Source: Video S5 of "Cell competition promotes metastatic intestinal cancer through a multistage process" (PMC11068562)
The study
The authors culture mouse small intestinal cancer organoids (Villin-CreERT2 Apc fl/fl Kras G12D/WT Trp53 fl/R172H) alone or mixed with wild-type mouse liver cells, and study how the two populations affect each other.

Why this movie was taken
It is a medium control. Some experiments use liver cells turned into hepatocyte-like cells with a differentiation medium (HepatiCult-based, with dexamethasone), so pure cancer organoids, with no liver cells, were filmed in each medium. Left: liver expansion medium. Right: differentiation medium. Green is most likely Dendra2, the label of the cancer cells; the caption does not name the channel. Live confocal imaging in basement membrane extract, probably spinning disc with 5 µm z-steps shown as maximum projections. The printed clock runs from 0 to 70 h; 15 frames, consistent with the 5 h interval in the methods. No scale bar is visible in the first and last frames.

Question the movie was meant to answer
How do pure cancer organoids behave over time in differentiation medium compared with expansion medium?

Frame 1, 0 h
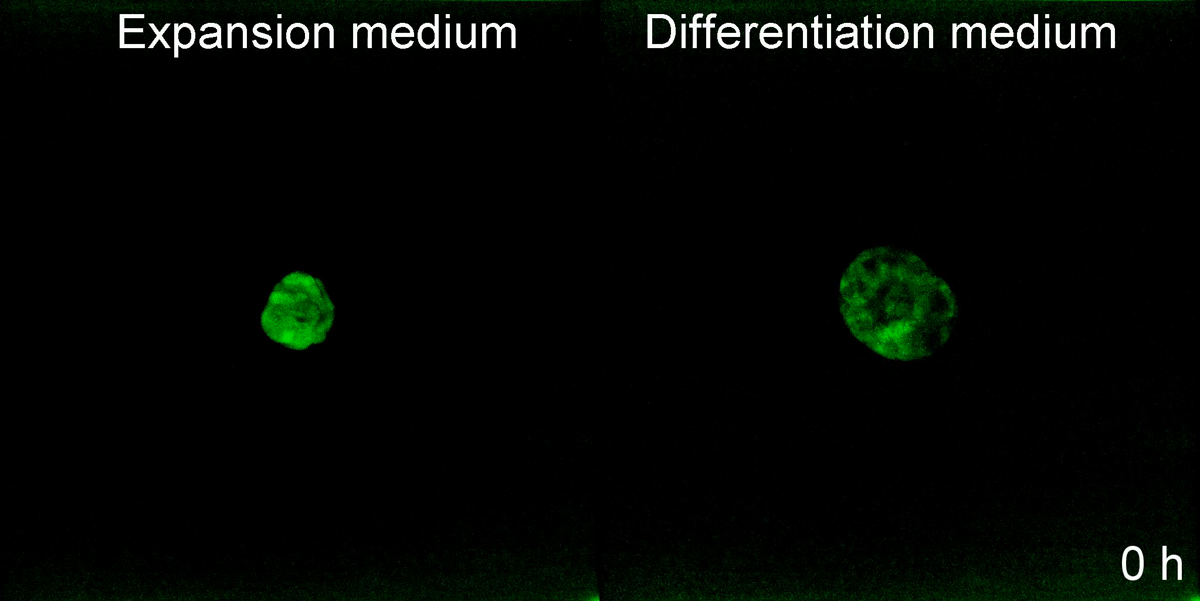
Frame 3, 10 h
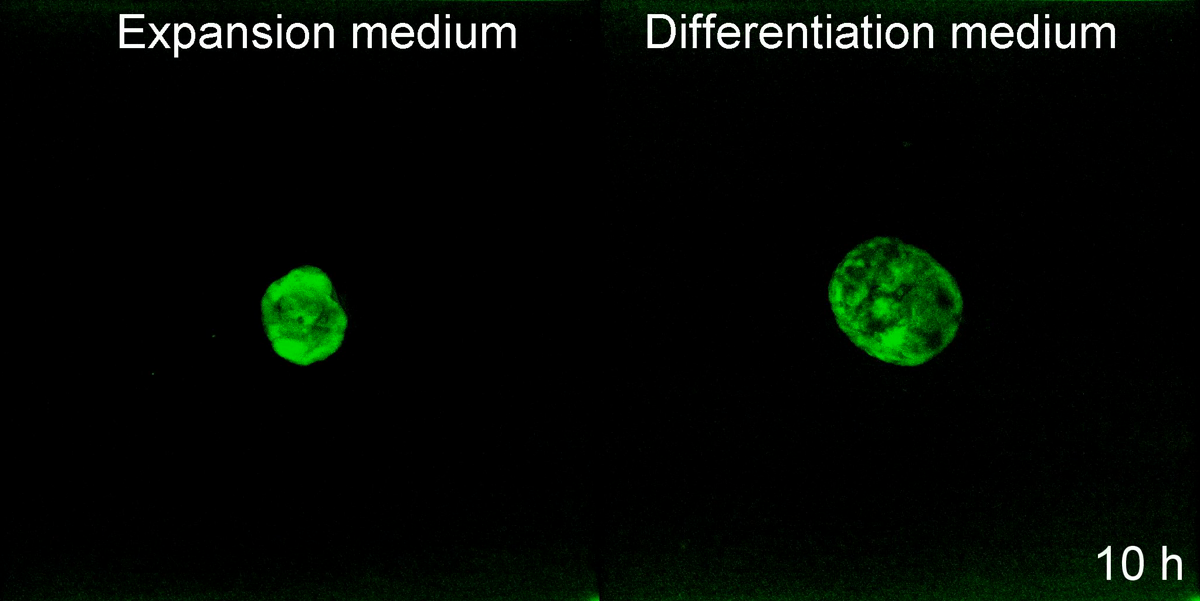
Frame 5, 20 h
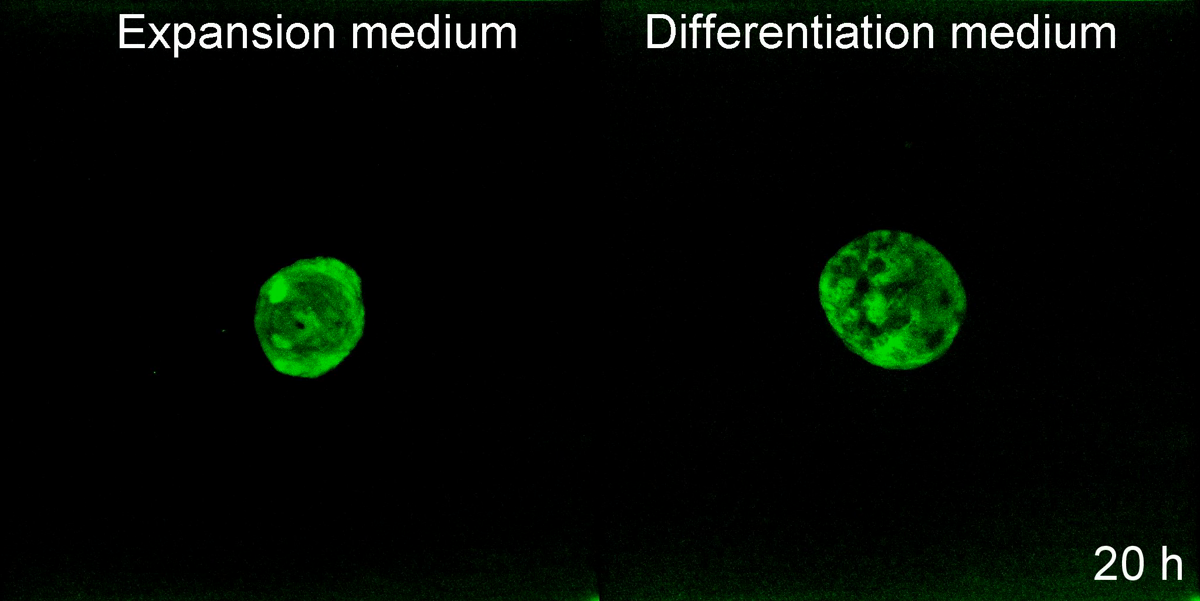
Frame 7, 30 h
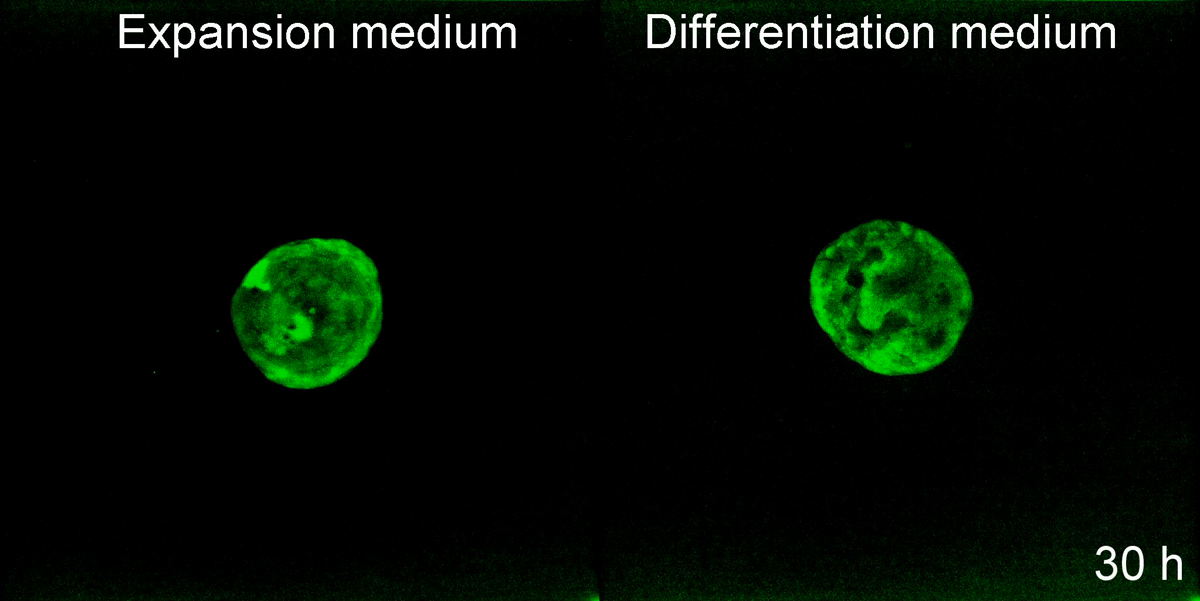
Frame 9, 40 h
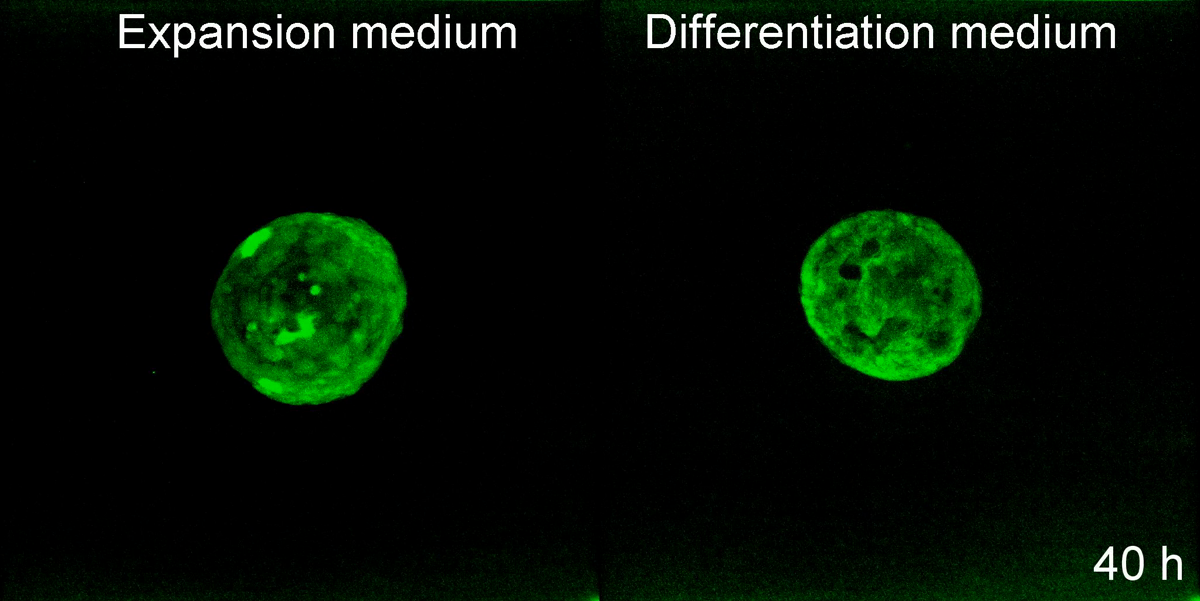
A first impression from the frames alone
A nearby gel particle seems to move toward the cancer organoid, then back away as the cyst swells. Seen: between about 5 and 15 h the near particle shifts toward the organoid by roughly a fifth to a quarter of the organoid's early width. It holds at 20 h, then retreats slightly by 30-35 h as the wall approaches it. The farther particle barely moves, so stage drift is unlikely. Established: epithelial cells can pull on matrix, and an inflating cyst pushes on it. Inference: the organoid may switch from pulling on the gel to pushing it at about the time its growth speeds up. The notes treated the gel as passive. It is one faint particle, so this is a lead only.

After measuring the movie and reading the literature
Gel speck drifts toward organoid, then moves back
One speck in the gel moved toward one growing cancer organoid for about 10 hours and then back out, but nothing shows that the organoid pulled it, and only the later outward push fits what is seen around other organoids.

What cannot be tested comes first: with one speck, a 5 h interval and only projections, the cause of the inward motion stays unknown. The missing tests are z-stacks, dense beads and a contractility inhibitor.

The movement itself is seen. A small green speck to the lower left of the expansion-medium organoid travels 21.6 px between 5 and 15 h, 20.6 px of it inward. It pauses at 20 h and moves back about 10 px by 35 h, when it fades close to the wall. A second speck farther out moves only 3 px in the first phase, so stage drift is out. The near speck is probably one object, since it is the only strong spot there and its brightness changes smoothly.

It is a single case. The same tracking finds this speck, and finds no inward-then-outward track among 82 near an organoid wall in nine panels of the five other movies. Only one of these lies in the comparable pure cancer control, so absence there is hardly tested.

The outward half is ordinary in kind. A swelling sphere displaces the gel: an incompressible estimate predicts 16 and 5 px for the two specks, and 10 and 3 px were measured. Specks near other swelling organoids also move outward.

The inward half does not look like pulling. The facing wall stayed at x of about 260 and the organoid was growing, yet the gap shrank from 58 to 37 px. The motion falls off faster with distance than a linear elastic gel would give, though from two points only. A faint streak on the opposite side moves away from the organoid. The organoid's centre and both specks go right and stop together at 15 h, and specks in both panels brighten early, as if height or focus were changing. Loose debris or a local gel shift is therefore more likely.

Evidence against my reading: the direction is close to radial; the shift is uneven; the organoid's vertical motion is opposite to the speck's; right-panel specks stay nearly still. A clear field-wide early shift appears in only one other panel, mmc7 right, where all 37 strict tracks drift right, and not in the rest.

The paper uses the movie only for growth in two media; Fig. 5 and Fig. S5, which shows these organoids, do not treat the gel. Pulling on collagen by tumour spheroids and mammary organoids is documented with bead fields. The switch from pulling to pushing remains an untested lead.

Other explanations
Organoid pulls and then pushes: about 15%. For: motion only 17 degrees off radial; far speck moves slightly the same way; no such motion in 82 other near tracks makes a general gel habit less likely too. Against: the facing wall did not retract, the organoid was growing (radius 42 to 52 px) and the gap shrank from 58 to 37 px; motion falls with about the fourth power of distance, steeper than r^-2 for a linear elastic gel, though this is two points only; the right-side streak moves the wrong way; no protrusion seen. Different object in successive frames: about 10%. Push from an out-of-view neighbour: about 7%; one does enter the lower left corner at about 55 h while the far speck shifts about 3 px toward the imaged organoid, 45-65 h, but early on the speck nearer that corner moved less. Whole-stage drift: about 3%; the far speck moves only 3.1 px.

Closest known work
Nearest opened: PMC8115695, human mammary organoid branches in collagen pull beads toward the tips, with relaxations outward on an hour scale. Same: inward and outward bead motion near an epithelial organoid. Differs: collagen, many beads, branches, no inflating cyst. PMC7192581 (opened): tumour spheroids in collagen give radially symmetric inward deformation; outward deformation by growth is named as possible but was not seen; Luminal B spheroids twitch in and out in about 20 min. PMC12859480 (opened): matrix detachment and handling displace spheroids in long recordings. PMC6514079 (abstract only): about one in ten chicken gut organoids migrates in Matrigel. Left as new if the pull were real: a pull-to-push switch round a swelling gut cyst in basement membrane gel. Eight searches did not find it, but it is not shown here.

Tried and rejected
Speck at 0 h as predecessor: noise level. More early markers around the organoid: too faint before 20 h, apart from the right-side streak. Faint speck at (170,323), 50-70 h, as the returning near speck: it stays still while the wall advances, probably at another height. Counts of inward motion in mmc7 right (15 of 32) were not taken as pulling, because strict tracks there show a common shift and none of 27 near tracks returns outward. A loose tracker on that panel gave a median shift of only (2,1) px, and the wider tracker gave 0 with 64 of 183 moving right and down; those sets mix both colour channels and may include fixed background spots. Late inward values in mmc5 left come from three specks over 200 px away, and a few in mmc5 right, not inspected singly. My first version treated early gel settling as usual in this set-up; a check shows it in one other panel only, so I narrowed it.

